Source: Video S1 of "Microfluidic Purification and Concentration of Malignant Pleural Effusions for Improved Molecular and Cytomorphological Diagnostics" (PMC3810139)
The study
The authors run human pleural effusions (fluid from around the lungs, containing red and white blood cells, mesothelial cells and sometimes cancer cells) through a chip designed to sort cells by size without labels, using fluid vortices, and test it as a preparation step for cytology and mutation detection.

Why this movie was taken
It shows the chip in operation on one bloody patient effusion. The chip is first primed with isotonic solution; a computer-controlled pressure system can deliver patient sample or isotonic wash and change the flow rate. Text printed on some frames names the operation. Greyscale, with no fluorescent marker described. The view is one part of the chip: straight channels (40 µm wide) opening into rectangular reservoirs (720 µm along the channel, 480 µm across). The full chip is designed to run at 6 mL/min. Described as real time; no clock or scale bar in the frames supplied; frame interval and flow direction not stated.

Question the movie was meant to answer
How do the cells of a pleural effusion behave in the channels and reservoirs as the fluid and flow are changed?

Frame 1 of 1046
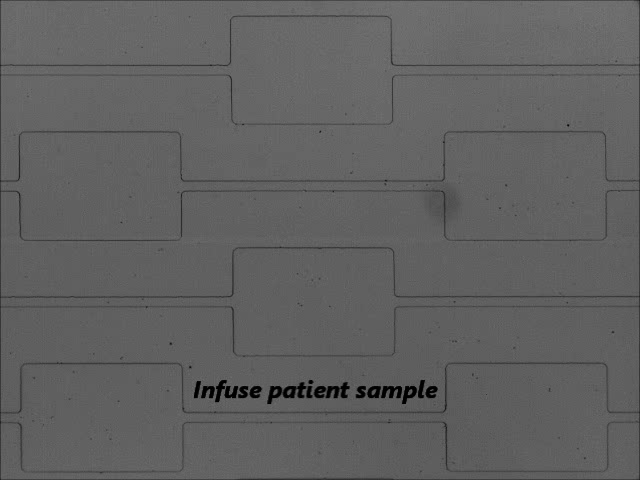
A bloody pleural effusion is a mixed suspension: abundant small, deformable, disc-shaped red cells (about 8 µm across), somewhat larger white cells, and far fewer large mesothelial or malignant cells, often 15-25 µm or more. The chip sorts them by how they respond to fast flow. In related inertial devices, shear-gradient lift pushes cells away from the channel centre until wall lift balances it. Where the channel opens into a reservoir, the wall lift drops away; large cells, whose shear-gradient lift rises steeply with diameter, drift sideways out of the jet into the recirculating vortices beside it, while most small cells are swept on. The movie will test whether this patient's rare large cells stay in orbit while red cells pass through, and whether a wash clears the red cells that get carried in.

For now the reservoirs hold essentially clear fluid, consistent with priming by isotonic solution. Although the caption announces sample infusion, no dense cell stream or orbiting cells are visible, so the effusion has probably not reached this region. The few dark specks cannot be called cells, since similar ones lie in the solid material between channels. A single frame cannot show whether the fluid is moving or vortices have formed.

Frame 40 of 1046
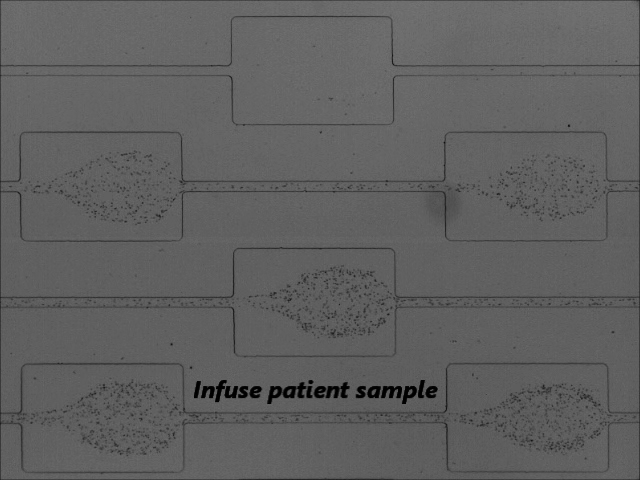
The effusion has now reached this region, and its cells, probably mostly red cells given how bloody the sample is, are being carried through rather than visibly sorted. If the parallel channels are numbered across the array, with the caption lying between the third and the farthest (fourth), the suspension reached the farthest first, then the third, then the second; the first has only a few cells in its reservoir. In the second channel, the first cells lay on the side facing those already filled. That fits laminar flow, in which cells stay on their streamlines with little mixing as the sample front sweeps across the array.

In each reservoir the cells fan out from the narrow end of a teardrop and converge abruptly at the other, suggesting flow from the narrow to the blunt end. Such fore-aft asymmetry implies some fluid inertia, but the broad through-stream is not the narrow jet flanked by large vortices expected at trapping flow, so flow is probably still low. The cell-free corners probably hold leftover priming fluid, slow or weakly recirculating. No large cell is distinguishable or orbiting yet.

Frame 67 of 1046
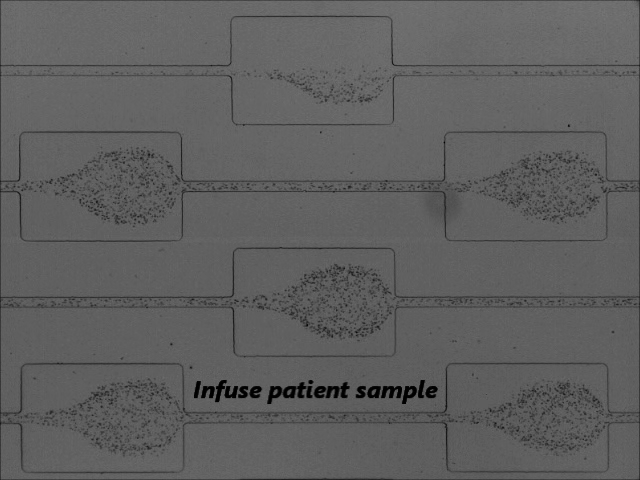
The effusion is now displacing the priming fluid from the first channel, one layer of streamlines at a time. Its cells first traced a thin arc along the plume border facing the filled channels, then filled inward toward the midline; only a few lie beyond it. Streamlines hugging one channel wall probably become that outer border as the flow widens, so sample entering along that wall appears there first. Cells this size diffuse far too slowly to cross streamlines during transit, so the channel stays half sample, half primer. This repeats the one-sided start seen in the second channel, which has since filled across its whole plume.

The second channel's cells have become denser, and the established plumes keep their teardrop outline and clear corners. The incoming stream has narrowed slightly before it flares, so flow may already be creeping up, but it is still below trapping conditions: cells are passing through rather than accumulating in vortices, and no large cell is identifiable.

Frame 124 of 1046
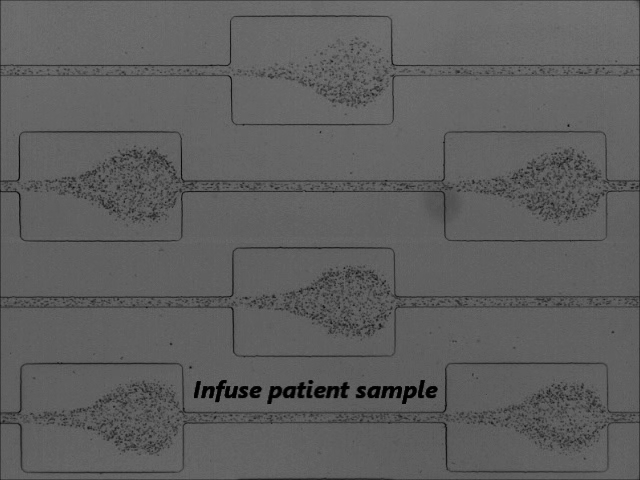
The flow is now probably speeding up. In every filled reservoir the incoming stream stays narrow for longer before cells fan out, and the plume's widest part has moved toward the outlet. This happens gradually and in all channels together, as expected from a rise in driving pressure rather than from more cells arriving. Faster fluid has more inertia, so it penetrates farther before spreading, and the cell-free zones beside the inlet lengthen. These zones probably contain growing recirculating vortices, but no cell within them traces the motion. The slight narrowing seen earlier was probably the start of this rise.

In the first channel, sample has continued replacing primer across the midline: cells now occupy both halves of the plume, though the last-filled half remains much sparser. No cells have visibly moved sideways into the cell-free zones, so size-selective trapping is not yet evident; inertial lift is probably still too weak, or large cells too rare.

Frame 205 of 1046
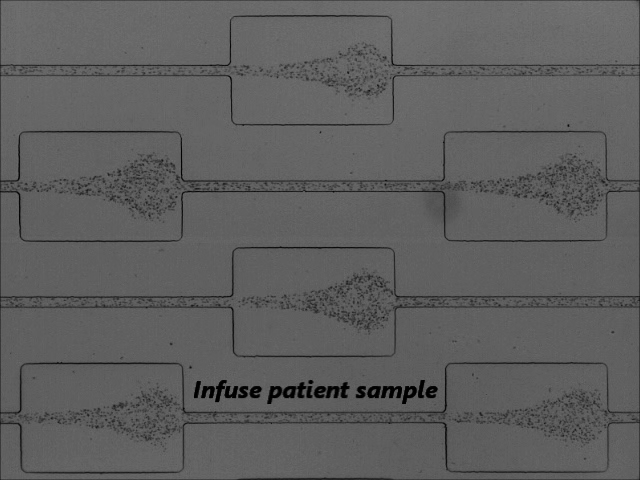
The flow is probably still accelerating, and the recirculating zones beside each stream are probably growing. In every reservoir the cells now stay in a narrow jet past the midpoint, then flare and converge close to the outlet; the flare has also narrowed. This progressed steadily in all channels, as expected from rising driving pressure. Each reservoir holds fewer cells, but the channels remain well populated, so the through-stream has probably shrunk to a smaller, faster-crossed volume rather than the supply failing.

The cell-free flanks show that cells are not yet crossing in visible numbers from the through-stream into the recirculating fluid. Such a vortex is bounded by a separating streamline that a cell must migrate across, and lift on red-cell-sized particles is weak. No large cell is identifiable, so selective trapping remains untested.

In the first channel, sample has continued to displace the remaining primer, but unevenly: the last-filled half of the plume still carries only about 60% as many cells as the other, while the third channel's plume is symmetric.

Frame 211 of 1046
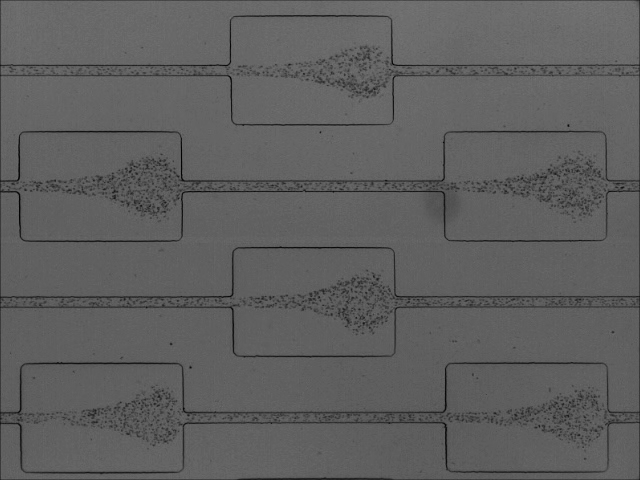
The system did not visibly change over these six frames: the effusion is still passing through every reservoir at about the same cell density. The "Infuse patient sample" caption has gone, but the channels remain full of cells, so there is no sign yet that wash has replaced sample here.

The speckle pattern of cells differs between the frames while the plume's outline holds, as expected if new cells keep entering and following nearly the same streamlines out. Small gaps and clusters in the narrow jet are probably just uneven cell spacing in the suspension. Any acceleration is too slow to show over so short an interval, which fits the gradual pressure rise inferred earlier but does not test it.

The flanks still hold no visible cells, so exchange into the presumed vortices remains negligible, and no large cell can be identified as trapped.

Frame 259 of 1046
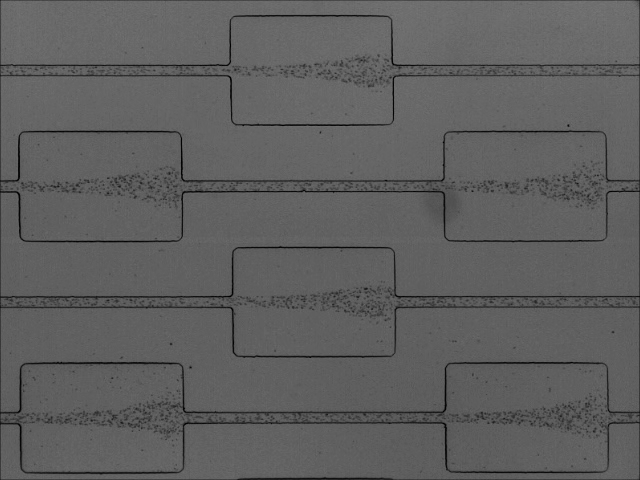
The recirculating zones have probably grown to nearly the full length of each reservoir, and the first few cells seem to be leaking into them. The through-stream has lost its rounded bulb and become a slim cone whose widest part meets the outlet wall. This narrowing ran steadily in all channels together, while the channels stayed full of cells, so rising flow still explains it better than a failing supply.

Small, scattered specks now lie in the formerly clear flanks, most noticeably in the farthest channel's reservoirs, some near the side walls and corners. They are probably cells from the stream's outer edge that were turned back at the outlet wall, where stragglers appeared earlier in this interval, and carried around the vortex's outer path. Orbits cannot be traced at this frame spacing. The specks look no larger than the through-going cells, so this is more likely incidental entry of small cells, which a wash would need to clear, than size-selective trapping.

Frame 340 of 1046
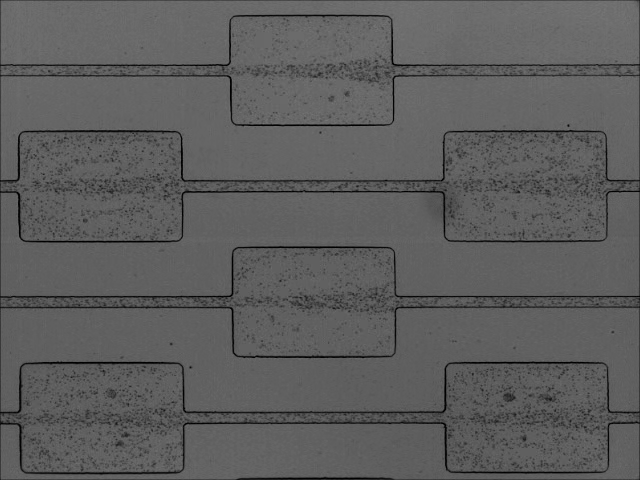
The reservoirs are now holding large bodies in their recirculating flanks, the first sign of size-selective trapping, while many small cells are also being swept in. Bodies much larger than the through-going cells appeared first in the farthest channel. They persist there at changing positions, mostly midway between stream and side wall, as expected of orbiting. Two now lie in one flank of the first channel's reservoir. The largest approach the 40 µm channel width, so these are probably cell clusters, with smaller ones possibly single mesothelial or malignant cells; cell type cannot be told here.

The earlier trickle of small cells has become heavy entry. They built up near the walls before spreading inward, leaving sparser patches beside the stream, which fits carriage around the vortex's outer path. The stream has narrowed further, so flow has probably kept rising. Small-cell loading is lighter in the first and third channels, for reasons not evident here. Trapping is therefore not yet pure; a wash must show which cells stay.

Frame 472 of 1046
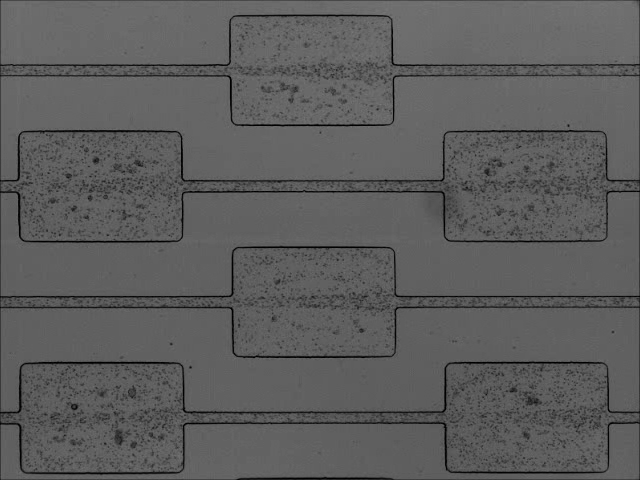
The vortices are now accumulating large cells across the array, so size-selective retention is working while sample still flows. Large bodies have built up gradually in both reservoirs of the second channel, and a few have appeared in the third. Few are recognizable in the cell-filled channels, so capture over time probably concentrates a rare population. Their changing positions, mainly midway between stream and side wall, fit orbiting under inertial lift. Some are clumped, so single cells and clusters probably coexist.

In the first channel they collect almost entirely in one flank, showing that the two vortices load independently; why is unclear. A sharply ringed, round body that entered the farthest channel's first reservoir stays in the same flank at shifting positions, supporting sustained trapping, although it may be a bubble or droplet rather than a cell.

Small cells still crowd both flanks, so the trapped population is enriched but not yet pure. The channels remain full of cells, so no wash has visibly arrived.

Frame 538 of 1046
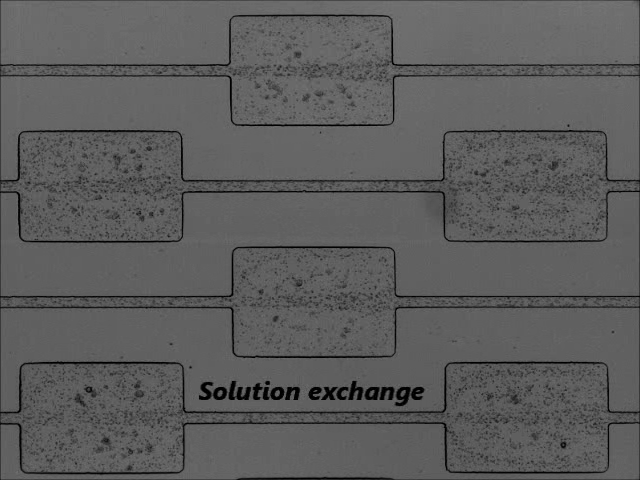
The vortices are still gaining large cells from flowing sample just as the operators announce the switch to wash. The third channel's reservoir, which lagged the others, has gone from about three large bodies to roughly six or seven spread over both flanks, so its lighter loading of small cells did not prevent capture. In the first channel the large bodies still gather mainly in one flank, with only one or two in the other, so that imbalance has persisted.

A second ringed, round body entered the farthest channel's downstream reservoir early in the interval and has stayed in one flank at changing positions. The earlier one remains in its own flank upstream, so retention is stable, though either could be a bubble or droplet.

Despite the "Solution exchange" caption, small cells still fill the channels, streams and flanks, so wash has not visibly arrived. Purification will probably require flow to stay high during the switch, since trapped cells depend on the vortices persisting.

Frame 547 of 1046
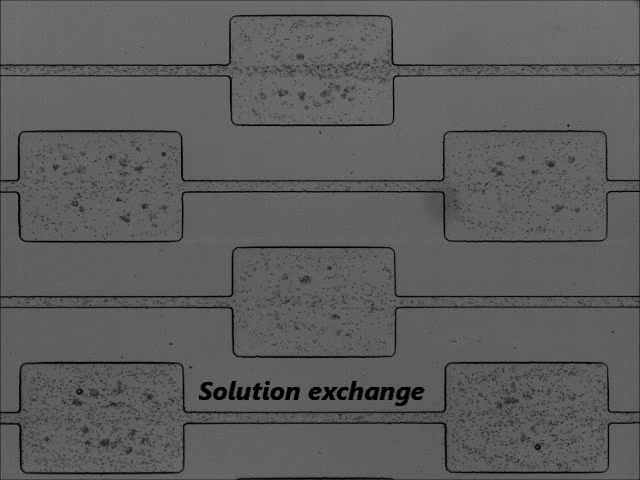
The wash has probably begun to reach the array, and small cells are leaving the vortices while large ones stay. In the second channel, the cells thinned abruptly early in this interval, and both reservoirs lost their dense central stream. The small cells in their flanks then became sparser, but many large bodies remain, still changing position as they would in orbit. The third channel followed closely, losing most of its stream. In the farthest channel the stream is also fading but the flanks remain crowded, and the first still carries a visible stream, so wash is arriving unevenly across the array.

The small cells were probably never firmly held. They seem to have been exchanging continually with the through-stream, so once incoming fluid stops replacing them, their numbers fall. In a related chip, blood cells likewise enter the vortices only transiently [PMC4914319]. Large cells stay because stronger lift keeps them within the vortex, which must still be running. The two ringed bodies also remain in their flanks. This is the first evidence of purification here, though it is incomplete.

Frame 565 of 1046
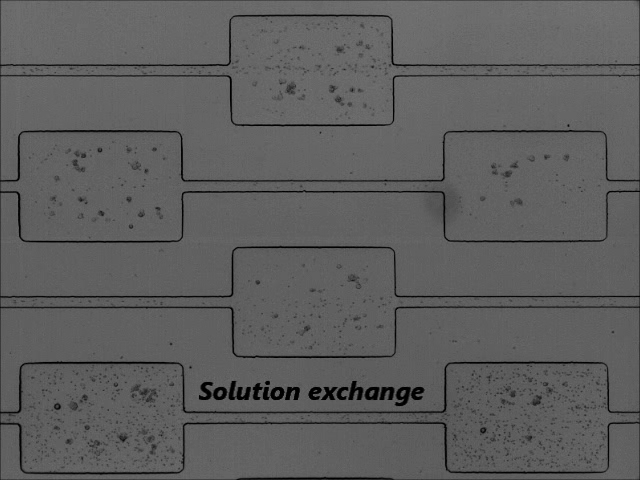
The wash is now purifying the trapped population: small cells drain from the vortices while most large cells and clusters stay in orbit. The second channel is furthest along. By mid-interval its small cells were mostly gone, yet its large bodies kept changing position within both flanks, so the vortices must have kept running through the fluid switch. The first channel's central stream faded more gradually to scattered cells, and its large bodies remain mostly in the same flank.

In the third channel, small cells cleared first from the side facing the second channel and linger on the other. In the first and farthest channels, the half of the stream facing these middle channels thinned sooner. Wash is therefore probably spreading outward in both directions from between the second and third channels by laminar displacement. This is a different order from filling, when sample entered the farthest channel first and swept across to the first. The farthest channel's stream has thinned, but its flanks drain last and are still well populated with small cells.

Both ringed bodies remain in their original flanks. Large cells now stand out more clearly, but that probably reflects less crowding rather than new capture.

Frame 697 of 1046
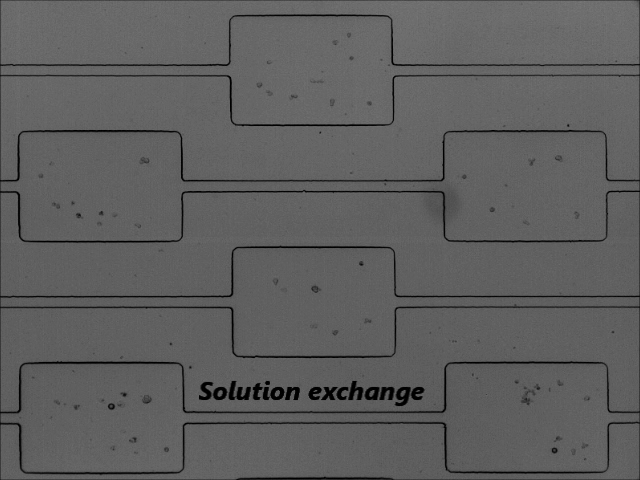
The wash has now cleared nearly all the small cells, leaving an enriched population of large cells in the vortices. Small cells thinned gradually. The third channel was mostly clear by the middle of the interval, while the farthest still held some late on. The connecting channels became almost empty, so little is entering to replace what leaves.

Large bodies kept changing position and held their numbers fairly well for most of the interval. Late in it, about a third of them, together with the remaining small cells, vanish from one shown frame to the next in all the reservoirs, and the wall outlines shift at the same instant. This is most likely a cut that skips part of the wash rather than sudden ejection. Some large cells were therefore probably lost during the wash, most clearly from the first channel and the second channel's first reservoir, but whether slowly or at once was not recorded. A faint streak on the first reservoir's midline could be a cell being swept out or one on the fast, jet-side leg of its orbit.

Both ringed bodies persist in their original flanks on either side of the cut, so the vortices are probably still running.

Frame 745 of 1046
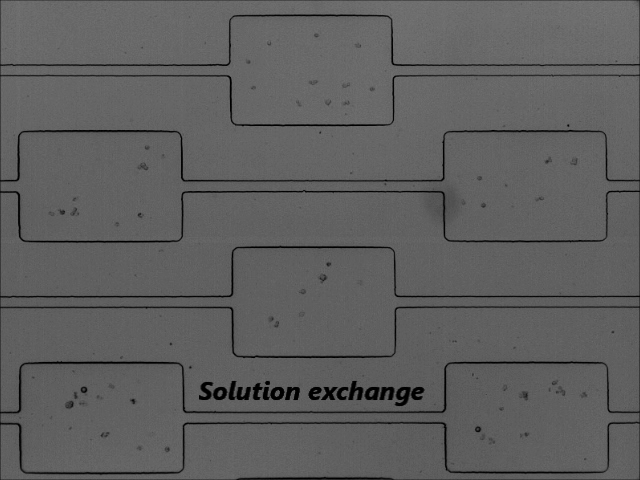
The large cells are now stably retained. Each reservoir keeps roughly the same number of bodies, about 6 or 7 in the third channel and 10 or so in the first, while the connecting channels stay nearly empty. With almost nothing visibly arriving to replace losses, steady numbers imply that the remaining cells are held on recirculating orbits rather than exchanging with the wash.

The cells keep changing position around a largely empty midline. In the farthest channel's first reservoir, the ringed body and the largest cell or cluster repeatedly draw together and separate within one flank, so they probably circulate at different rates without sticking. In the third channel, three cells in one flank likewise form passing pairs that soon come apart. The largest body in the opposite flank behaves differently: it stays one compact, lobed unit throughout, so it is probably an adherent cluster. Streaked bodies beside the farthest channel's downstream jet suggest fast jet-side travel.

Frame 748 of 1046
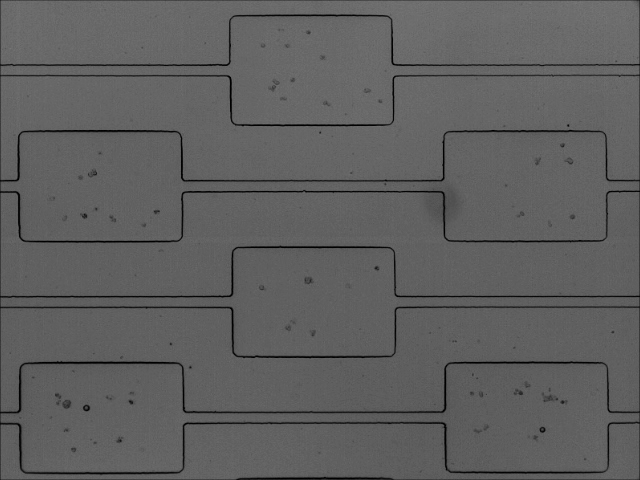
The trapped large cells are still circulating within their own vortices, with no net loss as the "Solution exchange" caption disappears. In the third channel, seven bodies remain, four in one flank and three in the other, although all have moved. The first channel likewise keeps about four and seven. Stable numbers on each side, with the connecting channels nearly empty, suggest that few if any cells cross the jet or leave with the wash.

Two cells that lay side by side in the third channel at the start are soon separated by several cell diameters. Neighbouring orbits turn at different rates, so loose companions drift apart. The downstream ringed body in the farthest channel swings over much of its reservoir's length without leaving its flank, as expected of a long, reservoir-spanning vortex. The flow is therefore still high enough for trapping, with no sign yet of a drop that would release the cells.

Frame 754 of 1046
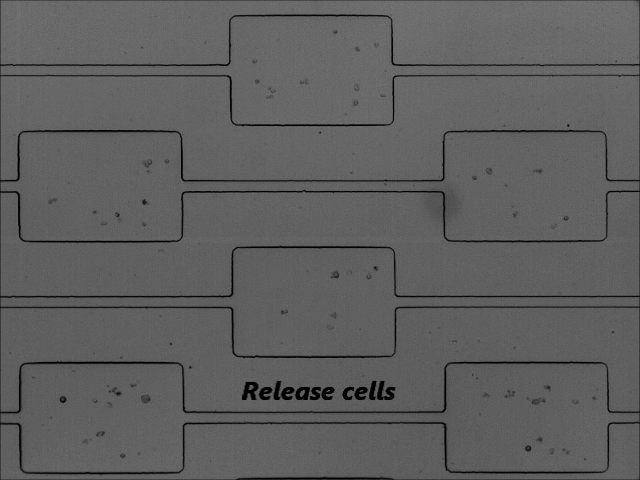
The large cells are still held in the vortices although the operators now announce "Release cells", so release has been ordered but is not yet visible. In the third channel four bodies remain in one flank and three in the other, and the first still has about four and seven. The connecting channels carry no obvious stream of departing cells, and both ringed bodies stay in their own flanks.

The cells keep circulating quickly: the upstream ringed body closed on the large cluster, then separated from it again. Bodies change position in every reservoir as the caption appears, so the flow has not stopped.

In related vortex-trapping devices, lowering the flow makes the vortices dissipate [PMC4914319], so cells lose the recirculation that holds them and follow the through-stream out. The expected signs here would be cells converging on the outlet and falling counts.

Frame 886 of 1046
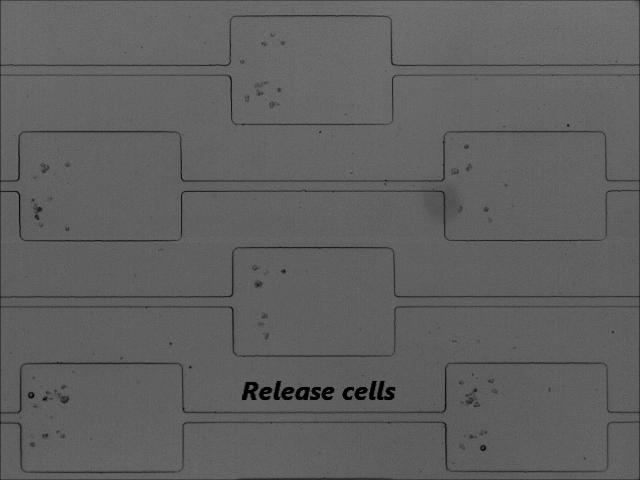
The vortices are now shrinking toward the inlets, carrying their trapped cells with them, so release is probably under way although no cell has visibly left. Soon after the caption, cells still circulated over much of each reservoir. They then withdrew steadily from the outlet end, in every channel together, and now crowd the inlet third. This reverses the lengthening of the cell-free zones as flow rose. Falling pressure probably reduces the jet's inertia, so it spreads sooner and confines recirculation to a shorter pocket. The reservoirs also narrow by about 1% while the spacing between them holds, which fits an elastic chip relaxing as pressure falls.

The third channel still has four and three large bodies, and the first about four and seven, with both ringed bodies in their original flanks. Cells keep changing relative positions within these pockets, so recirculation persists. My expectation of direct convergence on the outlet was wrong: the cells first gather at the inlet.

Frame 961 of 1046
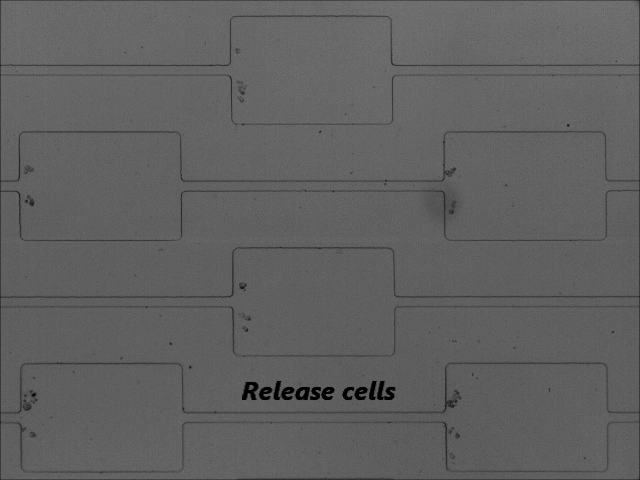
The trapped cells are now being released: as the recirculating pockets shrink into the corners beside each inlet, they can no longer hold everything. Cells still shift position within the pockets, but in the first channel about four and seven large bodies have fallen to roughly one and four or five, while the third retains one or two and three.

Release follows an outer route and starts early in the interval, when single cells run along the side walls of the third and second channels' reservoirs; others follow one by one in every channel. Later, both ringed bodies in the farthest channel and a dark body in the third move outside their pockets, along the side walls and out. Their long retention has therefore ended. As flow falls, the through-stream probably spreads to the walls, and bodies left outside the contracting vortex boundary join its outermost streamlines. The dark body then appears in the channel beyond its outlet. The upstream ringed body apparently turns up in the downstream reservoir and is gone moments later, so the weakened vortices there do not recapture it.

Release is staggered: the farthest channel's large cluster still remains near its inlet, so leaving probably depends on orbit position as well as size.

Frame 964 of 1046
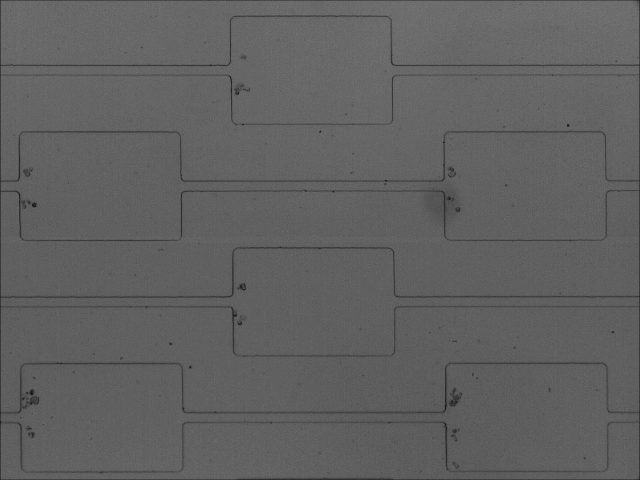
The remaining large cells are still turning inside the small pockets beside each inlet, so enough flow persists to drive recirculation even though release has begun. In the third channel, the trio in one flank lines up, then rotates until one body lies against the inlet wall close to the channel mouth, as expected if fluid returns along that wall toward the jet. A pair in the second channel's downstream reservoir also swaps arrangement. The first channel still holds about one and four, and the third one or two and three, so losses come in episodes rather than as a continuous drain.

One body in the farthest channel's downstream reservoir behaves differently: it drifts steadily outward toward the side-wall corner while its neighbours stay nearer the inlet. It has probably crossed the shrinking vortex boundary and is starting the outer route out. A faint body on the third reservoir's side wall is gone by mid-interval, which may be another departure. The caption disappears without any visible change in behaviour.

